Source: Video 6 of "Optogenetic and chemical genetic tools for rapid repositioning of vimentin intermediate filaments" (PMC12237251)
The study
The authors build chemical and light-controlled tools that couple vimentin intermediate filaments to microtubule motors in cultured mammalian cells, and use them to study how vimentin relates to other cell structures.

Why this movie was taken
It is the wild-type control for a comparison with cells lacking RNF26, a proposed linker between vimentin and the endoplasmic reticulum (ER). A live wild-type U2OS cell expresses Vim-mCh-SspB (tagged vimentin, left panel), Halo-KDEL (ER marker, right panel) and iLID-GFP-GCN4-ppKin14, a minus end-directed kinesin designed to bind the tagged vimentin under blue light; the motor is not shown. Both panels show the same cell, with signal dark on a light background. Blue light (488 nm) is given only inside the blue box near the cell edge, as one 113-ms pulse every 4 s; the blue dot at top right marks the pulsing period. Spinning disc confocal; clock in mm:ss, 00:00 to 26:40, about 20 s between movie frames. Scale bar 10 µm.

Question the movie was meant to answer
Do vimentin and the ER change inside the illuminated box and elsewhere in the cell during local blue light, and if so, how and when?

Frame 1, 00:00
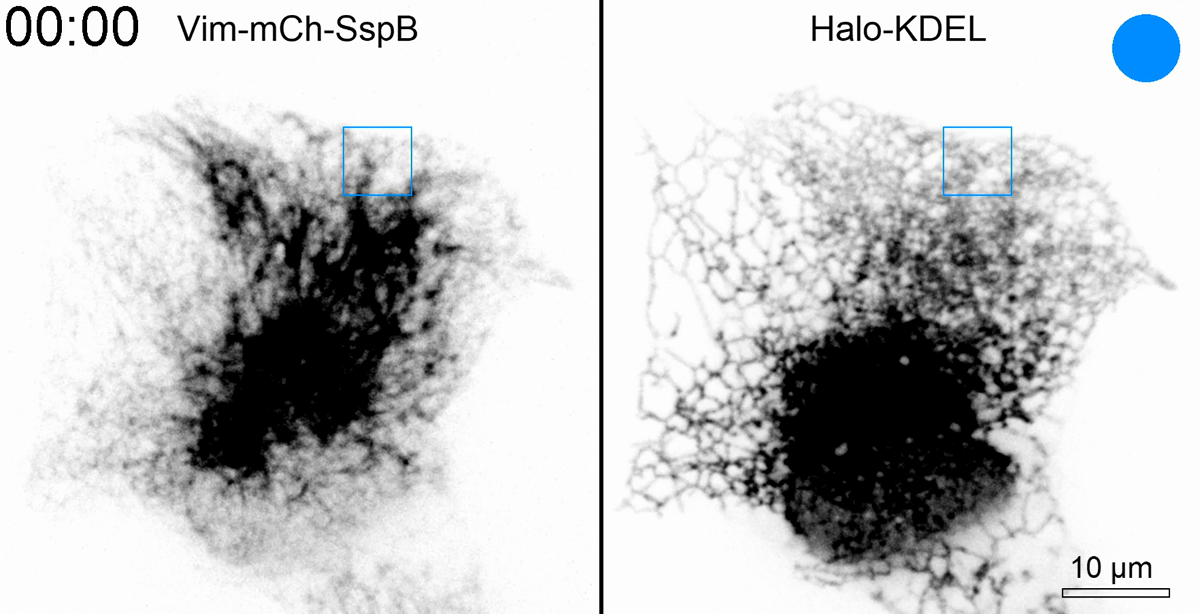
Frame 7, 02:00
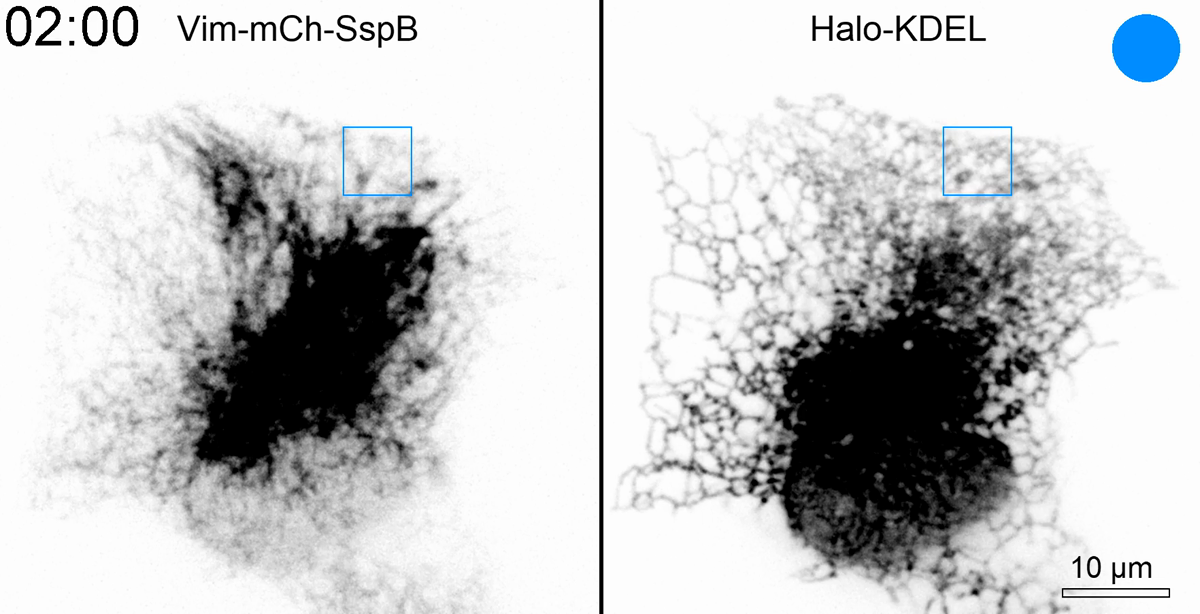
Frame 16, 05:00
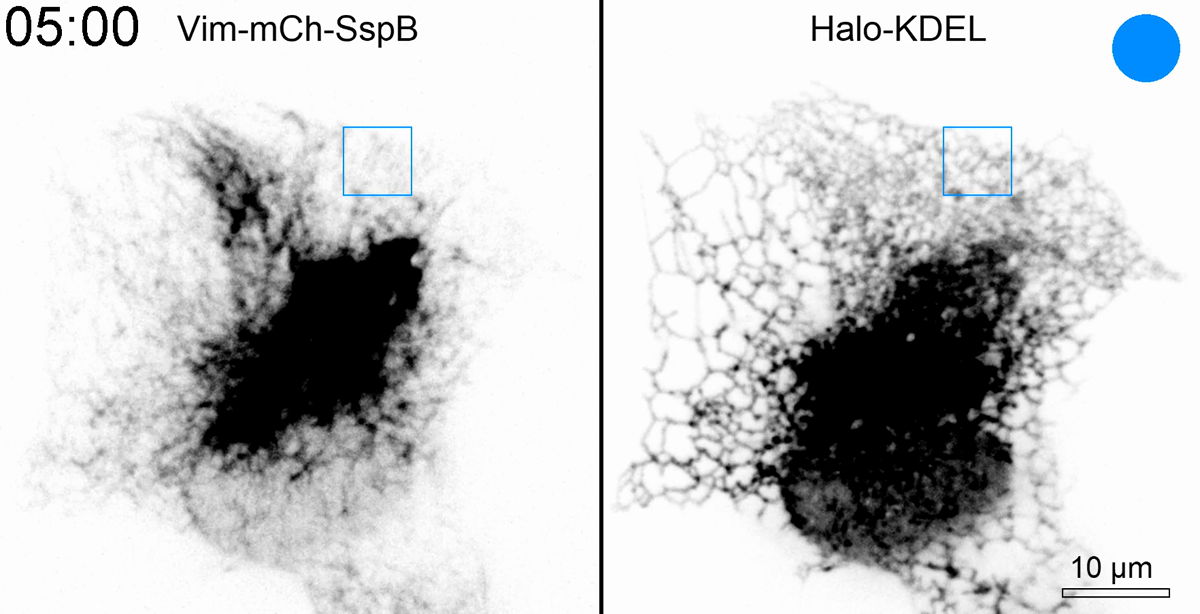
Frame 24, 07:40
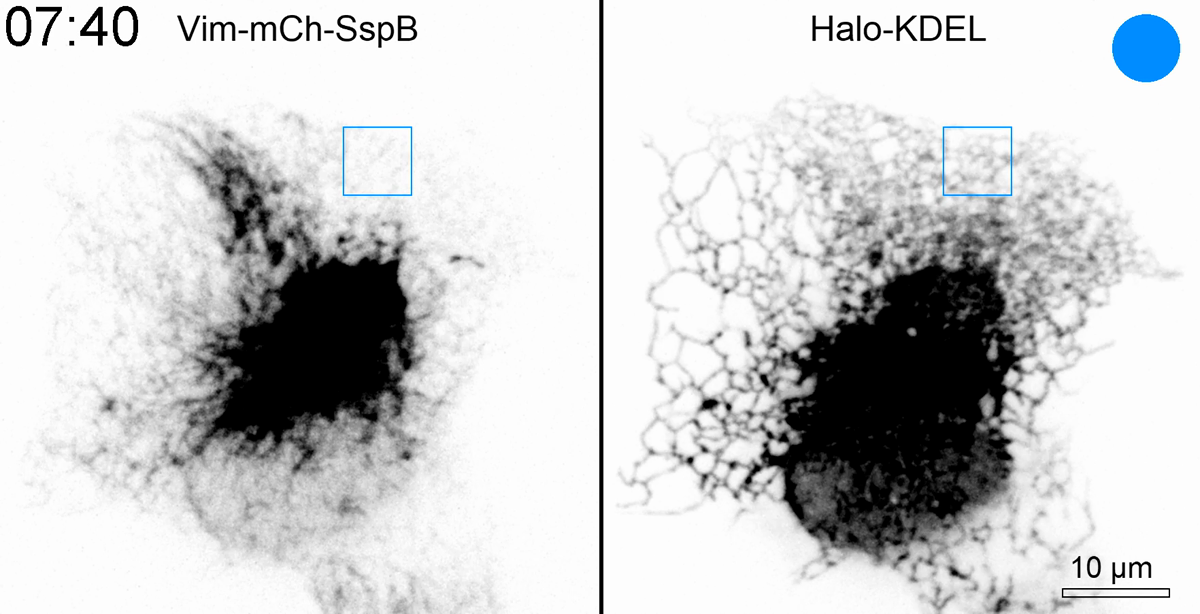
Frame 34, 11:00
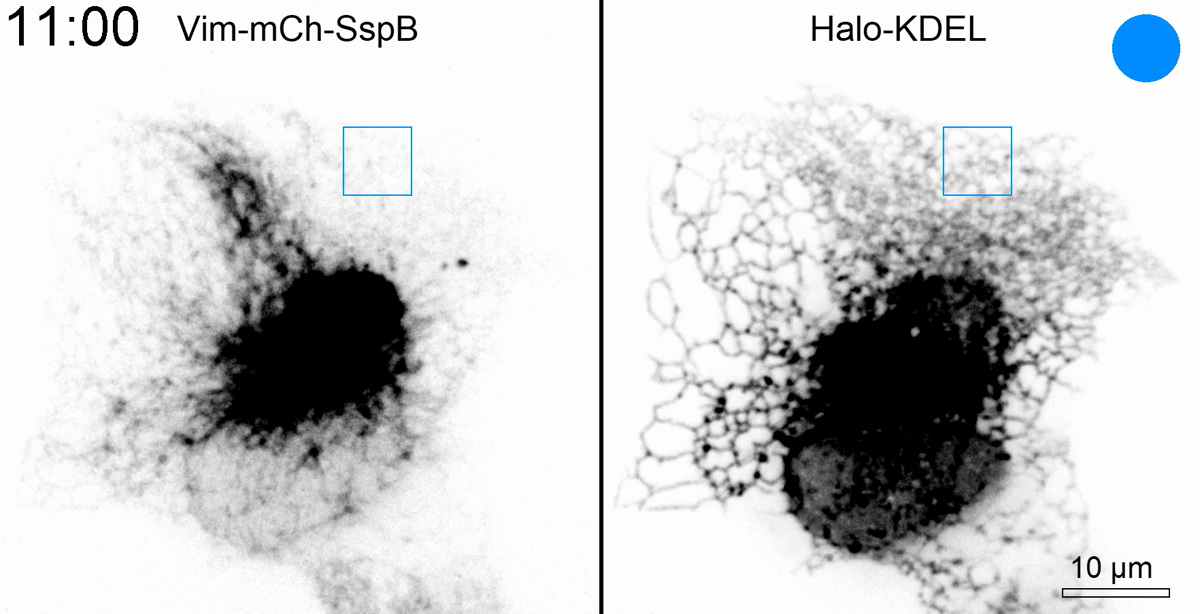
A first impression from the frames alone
Dense ER seems to fill the compacting vimentin minutes after the filaments have already closed up. Frames: by 01:20–02:00 vimentin in this sector is a nearly solid body, while ER there is still a paler, patchy mesh. ER becomes solid only around 04:20–05:00. Inference: rigid one-to-one attachment would densify both together, so a lag suggests that membrane flows in or is progressively trapped. This could help separate tethering (such as by RNF26) from entrapment. Display saturation of vimentin could create an apparent lag.

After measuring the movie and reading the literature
ER delay behind vimentin is a display artefact
In this one cell the endoplasmic reticulum seems to fill the shrinking vimentin mass minutes late, but mainly because the vimentin picture was already near black: where both signals can be measured, they move at about the same speed and pause and restart in the same frames.

First, what could not be tested: vimentin inside the compacting body is clipped from the first frame, so its true accumulation cannot be read from this movie. The conclusion rests on material outside or at the edge of the body, in 1 of 1 local wild-type cell.

When a minus-end motor is recruited to vimentin near one edge of the cell, the filaments there are drawn into a compact body beside the nucleus. The body looks solid by about 2 min, while ER over the same place becomes solid only at 4-5 min. That displayed sequence is real. The question was whether membrane flows in late or is progressively trapped.

The two signals do not start level: vimentin at grey 235 of 255, ER at 162. If vimentin is given the ER's own time course and then clipped, its picture closes nearly on schedule in 2 of 3 regions (92% predicted, 96% observed at frame 7; 89 and 90%), falling short in the third (72 and 84%). Meanwhile vimentin goes on leaving five zones outside the body, half gone only at 107-180 s and 90% at 278-350 s, against 96-99 s and 271-311 s for ER gain. The motion is stop-and-go, and both structures stall at steps 7-10 and restart at step 11, with r 0.92 at zero lag and a displacement ratio of 1.03; the unlit side shows no net motion. Where the rate correlation peaks near zero (9 of 15 pairings) it recovers an ER delay of 60 s or more when one is imposed.

Against this reading: 6 of 15 pairings peak elsewhere (2 with ER later), clip-matching leaves 0.5-2 min of delay, a coarser tiling gave a displacement ratio of 0.81, and ER moved at about 70-80% of vimentin speed in the first minute.

Neither other movie shows a lag of minutes (0 of 2). In the RNF26-knockout cell, rates peak at 0 to +20 s and imposed delays are recovered. Under whole-cell light, 22 of 31 gaining tiles peak within 30 s of zero, 6 have ER later and 3 earlier; 83 losing tiles have median 0 s. Fig. 8C, with 8-9 cells, shows no visible delay of ER loss in wild type, and the paper already says that ER sheets and matrices move with vimentin.

So the lag is most likely a display effect. The mechanism of joint movement stays open: a tether and a mesh that traps ER from the start would both give zero lag.

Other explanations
Late inflow or progressive trapping of ER in an already closed body (about 5%): for, ER darkens after vimentin looks solid, and the residual delay after clip-matching; against, joint motion at zero lag with a test shown to detect a 60 s delay, and no lag of minutes in movies 5 and 7. Trapping that acts from the start is NOT excluded: it would also give zero lag, so timing cannot separate tether from mesh.
Brief slack at the start, as a minor effect beside the main one (about 15%): steps 1-3, ER 1.51 against vimentin 1.88 px/frame in dense-ER tiles (difference CI -0.62 to -0.13) and 1.46 against 2.04 in sparse tiles, no deficit later; against, 0.1-0.2 µm in all, whole-pixel matching, overlapping tiles, 1 of 1 local WT cell and not seen in the KO cell.
Stage drift or jitter (under 3% for the inward motion): no net motion on the unlit side, although jitter probably adds to zero-lag correlations.
mCherry bleed-through into ER (under 3%): the lobe is near black in vimentin and pale in ER at frame 1; dyes are mCherry and JF646.
Outward spread of perinuclear ER (about 5%): the ER threshold front advances outward at first, but streaks and tracked texture run inward.

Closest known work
PMC12237251 (source; opened): the nearest known result, same cell, ER matrix and sheets move with vimentin, with and without RNF26. What remains beyond it is only a technical point: the apparent lag in Video 6 comes mainly from display clipping, with a zero-lag motion measurement in one cell. PMC10505911 (opened at passages): vimentin anchors perinuclear ER through RNF26, shown by knockout and ER stress; no acute pulling and no lag found in the passages read. The source proposes entrapment in the vimentin mesh for lysosomes, not for ER. Four searches showed no paper reporting ER densification delayed behind vimentin compaction.

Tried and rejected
Fixed-threshold fronts along the lobe axis: ER front jumps between frames, used only as a picture. Baseline-matched pixels: only 65 low-grey vimentin pixels and the body retracts off them. Small-region rate correlations (left lobe, mid with flank zones): several peaks because motion is stop-and-go; not relied on, but counted above. Coarse hand-drawn boxes in movie 5, replaced by tiles. Broad intensity correlation in movie 7, replaced by the imposed-delay control. Unlit-side tile correlation (r 0.54) is probably jitter and not counted as coupling.

